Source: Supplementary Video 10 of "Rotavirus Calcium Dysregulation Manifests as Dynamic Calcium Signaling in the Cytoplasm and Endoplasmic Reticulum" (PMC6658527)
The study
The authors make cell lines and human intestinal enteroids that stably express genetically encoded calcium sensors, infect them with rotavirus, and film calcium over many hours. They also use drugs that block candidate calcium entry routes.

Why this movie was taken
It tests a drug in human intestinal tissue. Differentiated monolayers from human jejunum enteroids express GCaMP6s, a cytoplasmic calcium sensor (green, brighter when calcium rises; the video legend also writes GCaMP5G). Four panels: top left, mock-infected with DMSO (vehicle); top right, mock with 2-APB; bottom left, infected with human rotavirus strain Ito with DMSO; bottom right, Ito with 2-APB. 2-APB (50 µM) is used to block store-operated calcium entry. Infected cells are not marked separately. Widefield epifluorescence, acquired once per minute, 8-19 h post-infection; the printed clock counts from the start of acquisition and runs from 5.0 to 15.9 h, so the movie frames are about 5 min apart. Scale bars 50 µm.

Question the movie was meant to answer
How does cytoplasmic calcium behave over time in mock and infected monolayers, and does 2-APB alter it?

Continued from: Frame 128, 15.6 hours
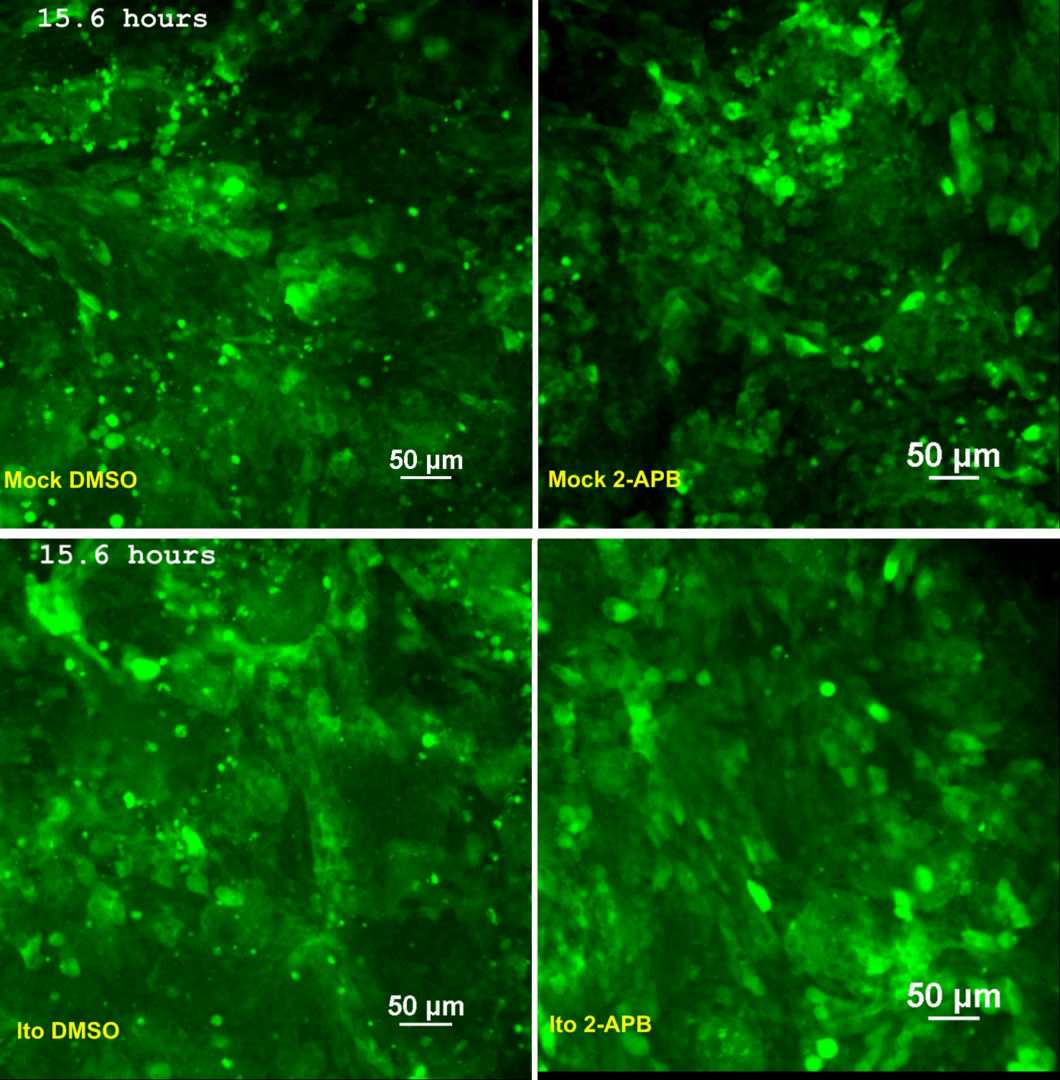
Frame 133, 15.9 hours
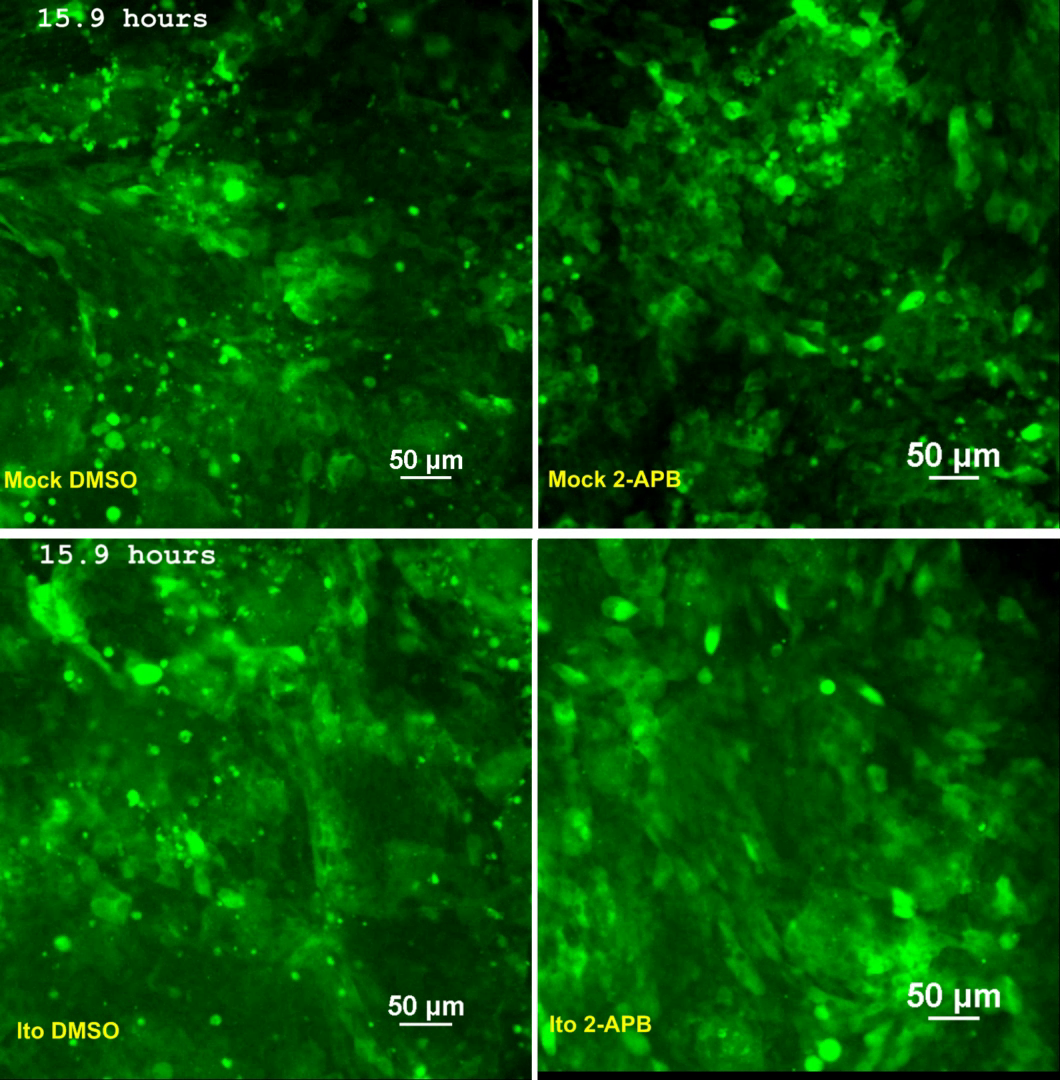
The epithelium ends the recording still signalling, but only locally. In Ito DMSO, a corner territory under 100 µm across, cut off by the field edge, saturates GCaMP6s at 15.8 h and clears within a frame, so this infected tissue can still release and re-sequester calcium. Ito 2-APB launches no group response. Different slender cells flash in turn, so single cells still mobilise calcium under the drug.

In mock DMSO, a cluster about 50 µm across, around a bright round body, saturates at 15.7 h and recovers by 15.8 h. The rounded cell at the former rosette margin dims, then brightens again near 15.9 h, continuing its cycle. In mock 2-APB, one edge cell flashes.

Across the movie, sheets larger than 10,000 µm² appear in 16 frames in Ito DMSO, 8 in Ito 2-APB, 1 in mock DMSO and none in mock 2-APB, with similar reach in the two infected panels. Resting signal also drifts apart, up about 12-15% in both infected panels and down 11-14% in both mocks, though haze and cell movement may contribute. Infection thus probably raises how often waves start, and 2-APB may lower it through Orai or IP3 receptors; one field per condition cannot settle this.

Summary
This jejunal epithelium keeps cytoplasmic calcium low with pumps, yet its cells can raise calcium together in brief waves. In other rotavirus work, infected cells release ADP, which acts on P2Y1 receptors and releases ER calcium through IP3 receptors in neighbours (PMC10790754); enterocytes also use this pathway without infection (PMC7891116). The movie shows the GCaMP6s rises but not the messenger. In Ito DMSO, sheets fired from 6.3 h to 15.5 h with lulls of up to about 1.4 h, mostly from recurring territories; one corner fired at 6.3, 6.8, 9.7, 10.3, 11.2, 12.2 and 14.0 h. Ito 2-APB fired sheets at 5.7, 6.1, 8.0, 9.9, 12.1, 13.7, just after 13.8, and 15.4 h, the last the largest of all, and smaller groups between. Mock DMSO mostly flashed locally, with one mid-monolayer cell cycling throughout, but launched one rosette at 15.4 h; mock 2-APB showed only small bursts. Every large sheet was gone one frame (about 5 min) later, so the cells kept working calcium clearance, probably by SERCA and plasma-membrane pumps. Some single cells stayed bright for longer.

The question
The movie answers partly. Infected monolayers show repeated, transient multicellular waves. Sheets above 10,000 µm² appear in 16 frames in Ito DMSO, 8 in Ito 2-APB, 1 in mock DMSO and none in mock 2-APB, so 2-APB roughly halves them here. The drug did not abolish waves, cap their extent or visibly slow clearance. Its persistence of waves is less surprising because, in cells expressing single receptor subtypes, 2-APB inhibited only type 1 IP3 receptors (PMC4080982). Median resting signal fell early in every panel except for little change in Ito DMSO, then rose in both infected panels to end 12-15% above its start, while both mocks ended 11-14% below. This is a modest change that haze, bleaching and cell movement could affect, and 2-APB did not remove it. Any effect on peak or duration is hidden by saturation and 5 min sampling. One field per condition, no infection marker and 2-APB's other targets prevent firm conclusions about store-operated entry.

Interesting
First, one rounded mock DMSO cell flashed and recovered dozens of times from about 5 h to 15.9 h, while neighbours fired only sometimes and the 15.4 h rosette arose beside it when it was dim. Such pacemaker-like activity shows repeated firing alone does not mark infection. The cycling is clear, its cause unknown; it could be a distinct cell type or a stressed cell. Image it faster, with apyrase or a P2Y1 blocker, then stain for cell type.

Second, some cells stayed dim inside saturated sheets while isolated cells beyond responded (9.3, 12.2, 13.7 h). This could reflect differing receptor levels, store filling or sensor expression. The pattern is clear, its cause uncertain; puff ADP uniformly, add ionomycin, then stain for P2Y1 and cell type.

Third, an Ito DMSO cell brightened abruptly at 13.2 h and faded from about 14.0 h. The 13.5 h wave fired beside it, and the 14.9 h wave was centred within about 20 µm of it. It may be an infected source that recovered or lost sensor. Confidence is low to moderate, because the same region also fired at 7.4-7.6 h; image faster with a viral reporter or stain for NSP4 afterwards.

